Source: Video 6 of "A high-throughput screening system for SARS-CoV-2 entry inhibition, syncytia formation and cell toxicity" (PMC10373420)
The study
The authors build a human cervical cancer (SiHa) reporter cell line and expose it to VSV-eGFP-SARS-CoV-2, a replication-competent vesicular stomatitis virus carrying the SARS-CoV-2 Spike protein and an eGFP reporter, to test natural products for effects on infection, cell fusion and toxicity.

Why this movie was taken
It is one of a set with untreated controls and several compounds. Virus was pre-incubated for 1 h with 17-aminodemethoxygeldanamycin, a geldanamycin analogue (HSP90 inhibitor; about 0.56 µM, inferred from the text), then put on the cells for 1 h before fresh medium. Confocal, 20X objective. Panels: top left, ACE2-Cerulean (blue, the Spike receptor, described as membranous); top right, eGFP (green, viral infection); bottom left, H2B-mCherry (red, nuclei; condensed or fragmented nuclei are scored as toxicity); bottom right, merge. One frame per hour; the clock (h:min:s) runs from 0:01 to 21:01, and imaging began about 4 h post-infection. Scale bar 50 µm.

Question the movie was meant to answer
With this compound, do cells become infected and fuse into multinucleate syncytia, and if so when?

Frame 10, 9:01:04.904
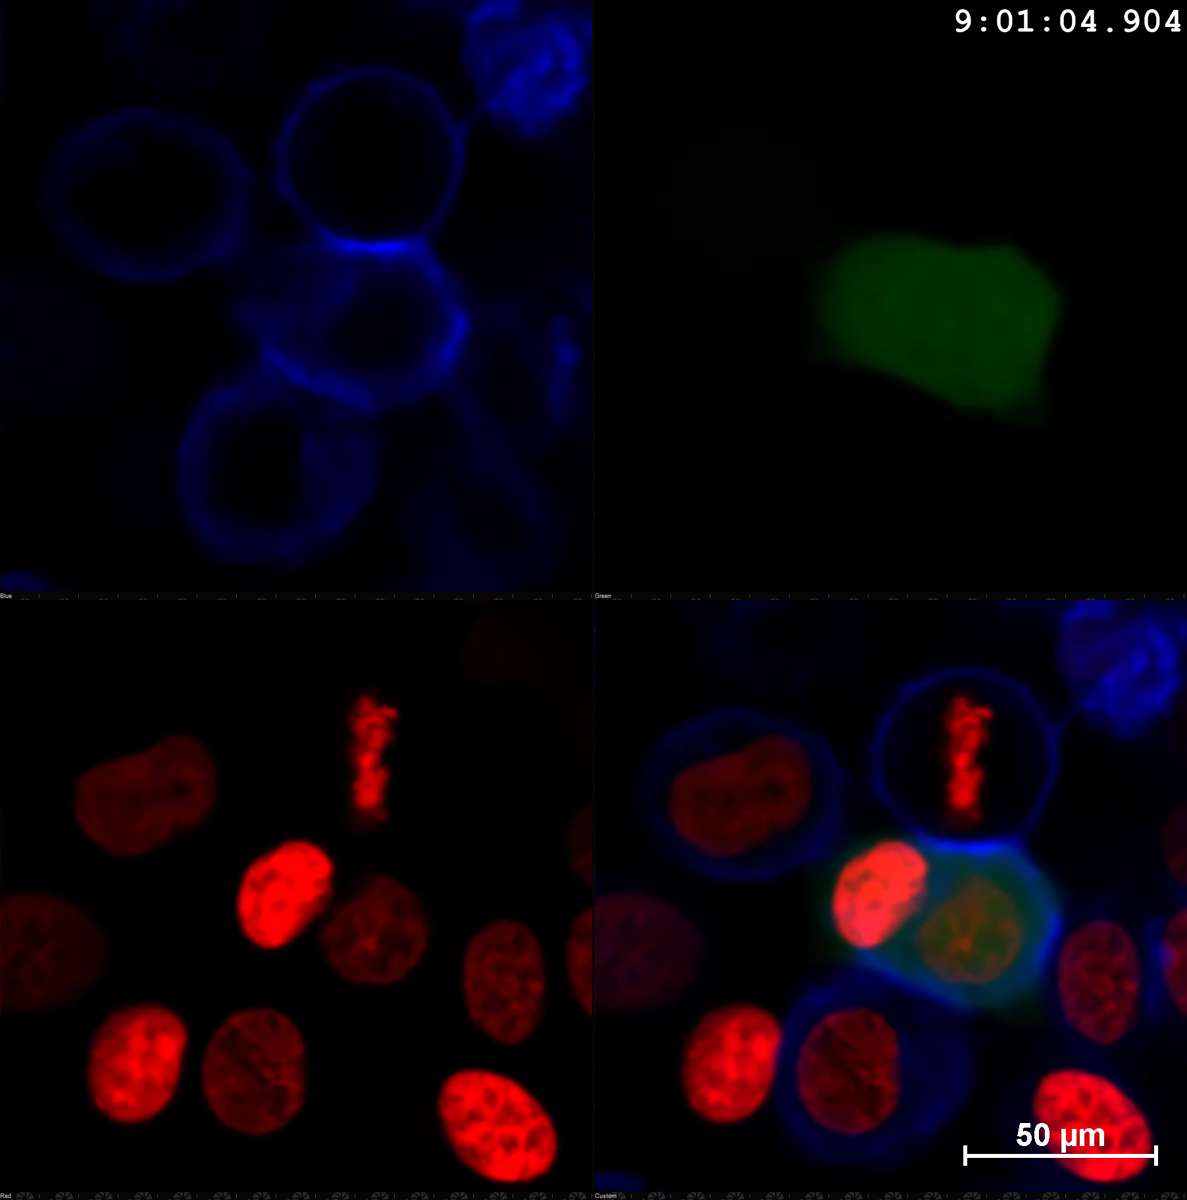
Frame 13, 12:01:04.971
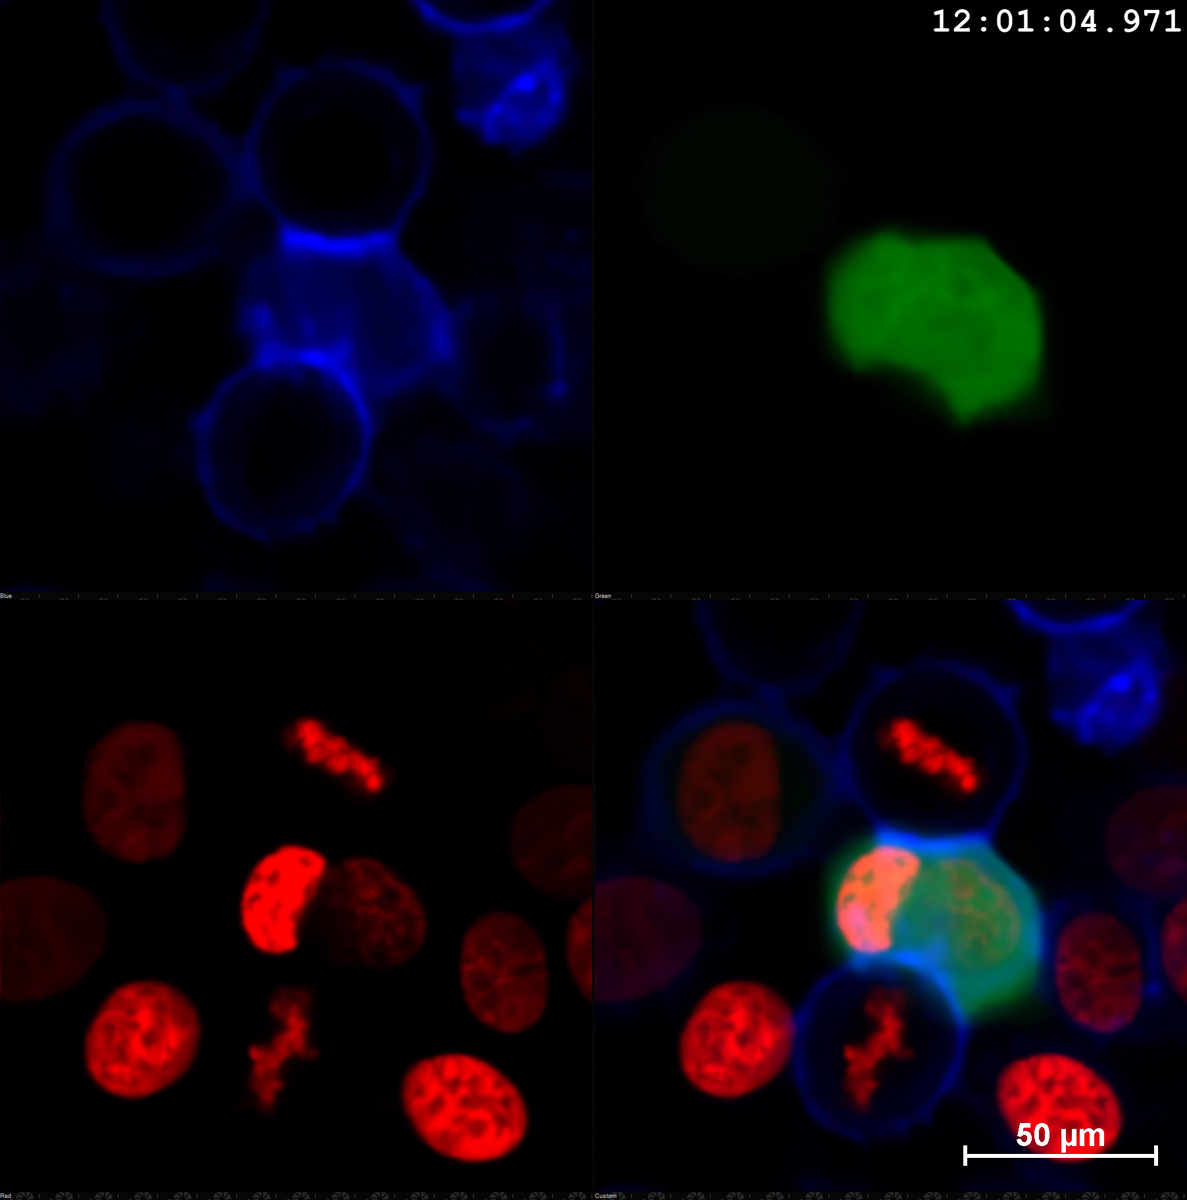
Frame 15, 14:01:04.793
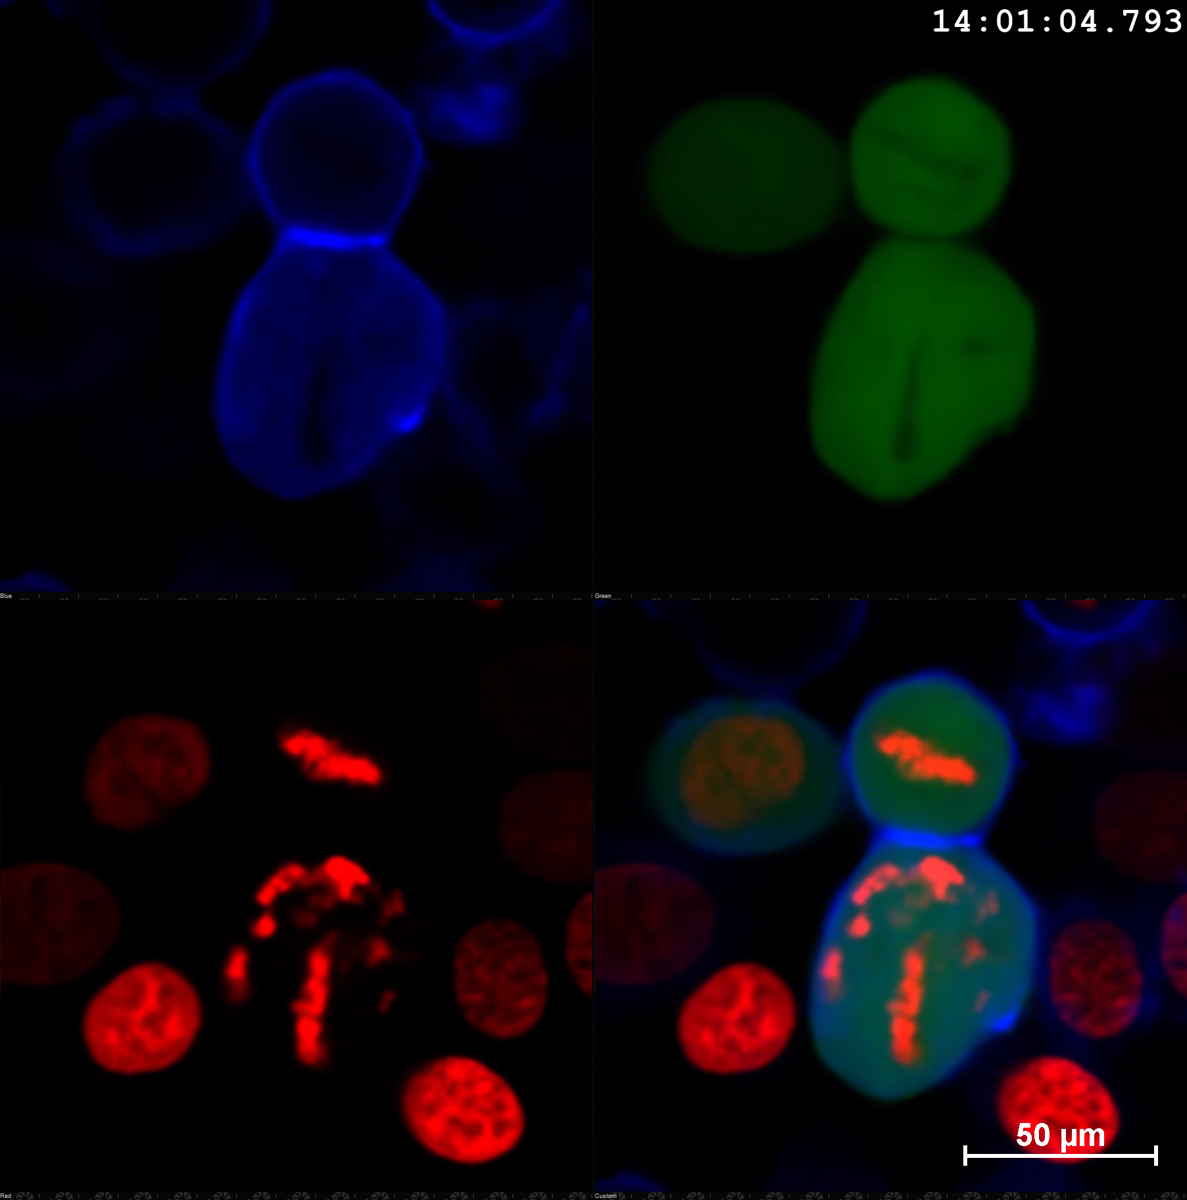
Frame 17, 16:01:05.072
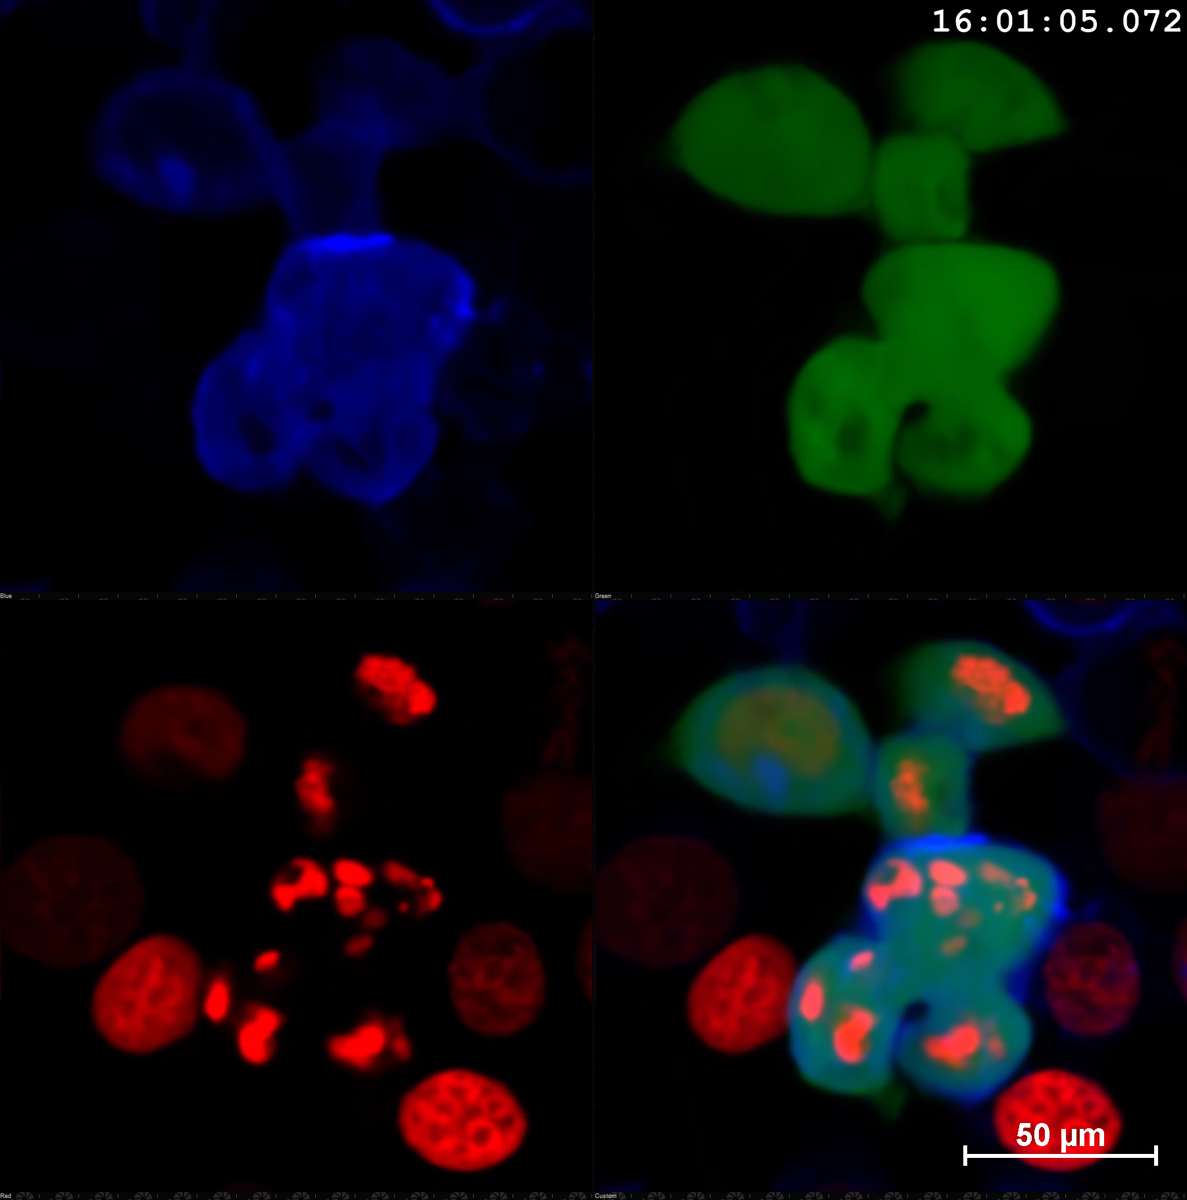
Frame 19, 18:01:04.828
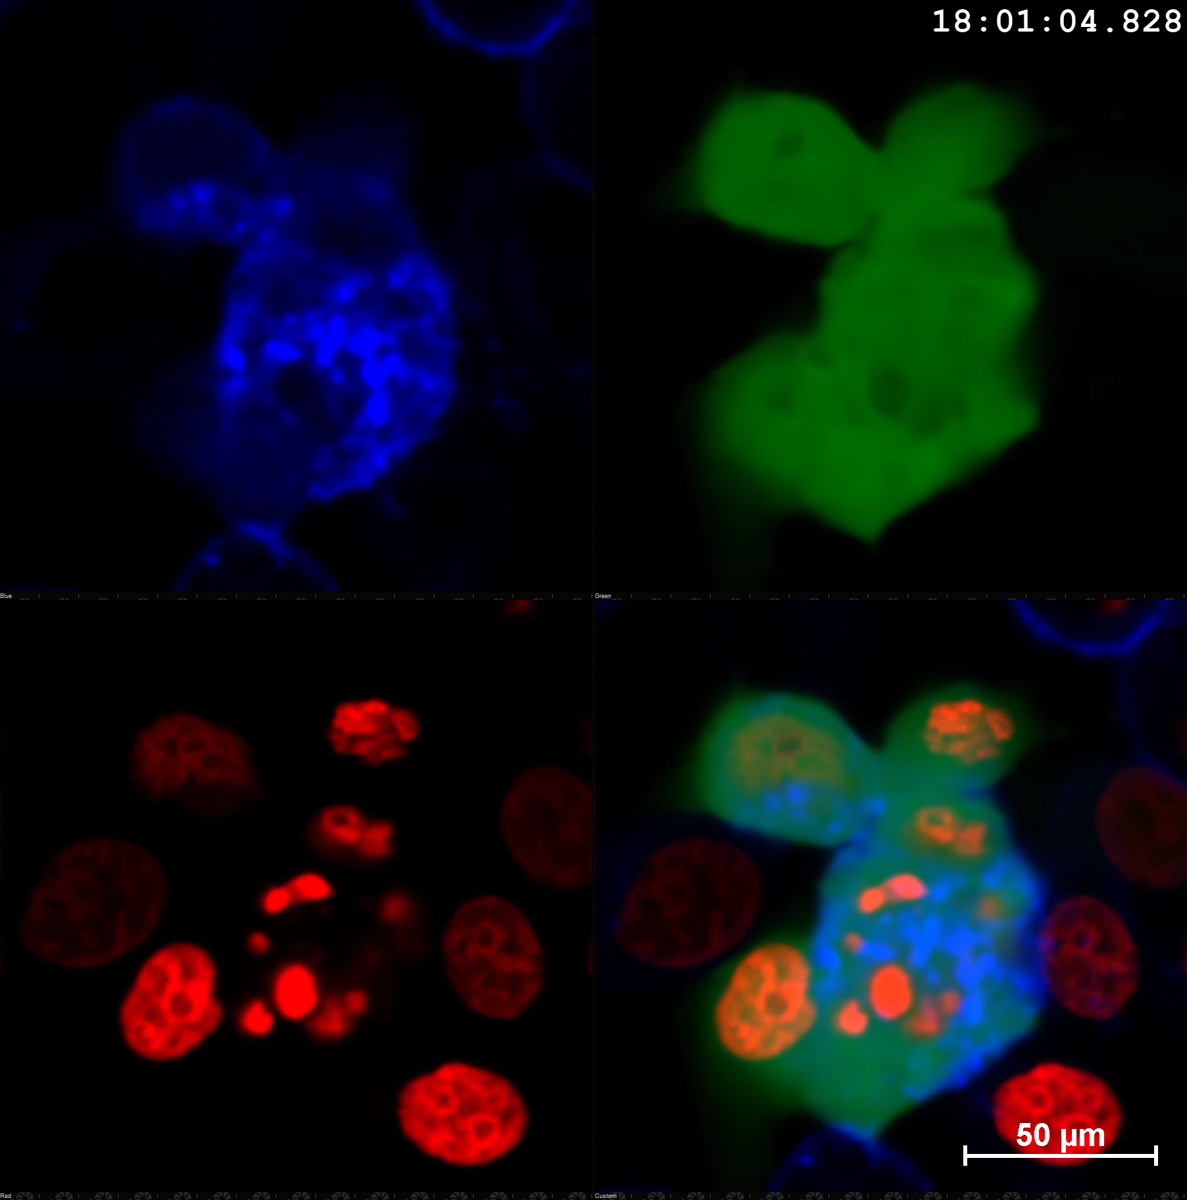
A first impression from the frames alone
EGFP crosses a persistent ACE2 wall, but the internal ACE2 pool does not. Seen: the upper cell has no detectable eGFP at 12:01, a clear signal at 13:01 and matches the syncytium at 14:01, while the bright ACE2 wall persists to 16:01. At matched eGFP the syncytium's interior carries much more ACE2-Cerulean than the upper cell or its daughters. Inference: the link passes a small soluble protein but not ACE2-bearing membranes, so the cells may sit for hours in a small-pore state before the wall is lost. The eGFP-bright, Cerulean-poor upper cell also acts as an internal control, arguing that eGFP bleed-through does not explain the syncytium's internal ACE2 signal. A fast independent infection remains possible, although the left infected cell brightened far more slowly.

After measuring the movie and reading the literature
Green protein appears before receptor-rich wall disappears
In one cell pair, a dividing cell pressed against a virus-made giant cell turned green within two hours while the receptor-rich wall between them stayed visible for about three hours, so protein probably leaked through an unseen opening; the movie does not show that this opening held back receptor-bearing membranes.

No test here can show the connection itself: there is no photobleaching, no z-stack and only one frame per hour. What is seen is one cell pair.

A metaphase cell sits on a small infected syncytium behind a bright band of ACE2-Cerulean. It has no eGFP up to 12:01, reads 30 at 13:01 and 65 at 14:01, against 69 in the syncytium. The band still spans most of the contact at 16:01 and is broken at 17:01. So green filling precedes loss of the visible wall by about three hours.

Transfer is the likeliest cause. In 10 of 10 onsets taken as independent infection, across five movies, the first detectable brightness was 1-5; here it was 30, and the rise levelled off at the syncytium's value. After division the daughter at the wall follows the syncytium while the far daughter slows. Three things weaken this. A dividing pair in the control movie goes from 0 to 16 in an hour without clear contact in the plane. The hourly gain alone is matched by a bright infected cell in Video 8. The far daughter's integrated signal rises about as fast as the left cell's. I put transfer at 75%.

The claim that the opening holds back ACE2 membranes is not supported. The syncytium has about twice the upper cell's interior Cerulean at equal eGFP, and that excess is real. But the upper cell is only as blue as infected, unfused cells at that green level, as bleed-through or haze would give. Two cells that later merged openly also reached full eGFP with little Cerulean, the granules staying central. One merged cell, the lower one, gained both within an hour and speaks the other way.

Pore size is unmeasured. By inference one opening of about 0.2 um radius would suffice, and parts of the wall show no eGFP dip at 13:01 and 15:01, so an off-plane opening is possible.

The full picture repeats in 0 of 5 other movies. Video 5 has three cells that step up in an hour while still separated by a dark gap, then merge.

The paper gives only onset times. The stage is known: PMC10507024 describes semi-fused cells, ACE2-GFP outlined and already holding partner mCherry, before a visible pore. What remains new is a long delay with a mitotic partner, seen once.

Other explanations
1. Size filter that passes eGFP but stops ACE2 membranes: about 12%; its key test came out against it.
- Against: two of two cells that merged openly late in this movie show the same state, G 2 to 90 with B 12 to 43 and G 0 to 89 with B 4 to 36, while the centre is B 235-251.
- For: one merged partner, the lower cell, gained Cerulean (5 to 50) with eGFP in the same hour, whereas the upper cell did not. So 1 of 3 merged cells speaks for it.

2. eGFP bleed-through or haze makes the upper cell's interior blue: about 75%. Blue rises with green in the left cell and in the isolated infected metaphase cell of Video 9 (G 11 to 104, B 15 to 54), and is present over H2B areas. It does not explain the syncytium's 1.3-2 fold excess, which later becomes granular. Against: gains may differ between movies, and no single-colour control exists. The first reader is right that crosstalk alone fails for the syncytium, but the upper cell is not a crosstalk-free control.

3. Independent infection of the upper cell: about 15%. The Video 4 pair keeps it open; 10 of 10 slow onsets disfavour it.

4. Wide opening in another plane rather than small pores: about 35% as the form of the connection. Video 5's steps occur in cells with a dark eGFP gap in plane (minimum 26, 14 and 8).

5. Splice, focus or display scaling: under 3%; no duplicate frames, and the left cell brightens smoothly.

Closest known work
Nearest, opened: PMC10507024. 4D imaging of spike/mCherry cells fusing with ACE2-GFP cells; a semi-fusion state is named in which mononuclear ACE2-GFP cells already contain mCherry, mCherry entry and the visible pore are timed separately, and ACE2 clusters form at the contact first. About 4% of cells are in that state at 30 min, almost none later; PIXN holds cells in it. Same: soluble protein passes before visible opening of an ACE2-rich contact. Left as new here: a roughly 3 h delay, an infected culture and a metaphase partner, in one pair.
Opened: PMC8104966, ACE2-spike synapses precede pore dilation, sometimes for long periods; cytosol transfer across a standing wall was not in the passages read.
Opened: PMC2646142, pore formation and pore expansion separated for reovirus FAST proteins; reviews microfusion and macrofusion.
Search hits only, not opened: PMC10081376 (preprint of the first), PMC9239137, PMC4723337.

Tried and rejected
- Low Cerulean as proof of a size filter: rejected.
- Upper cell as crosstalk-free control: rejected.
- Donor eGFP drop as proof of transfer: not used; another cell merged in the same hour.
- Rise rate alone as proof of transfer: rejected; Video 8's bright cell rises as fast.
- Far-daughter plateau as strong proof of import: downgraded; integrated signal rises like the left cell's.
- Wall free of openings: not shown at 13:01 or 15:01.
- Searches on baculovirus fusion and on myoblast or epidermal fusion gave nothing closer. One script failed and was rerun.

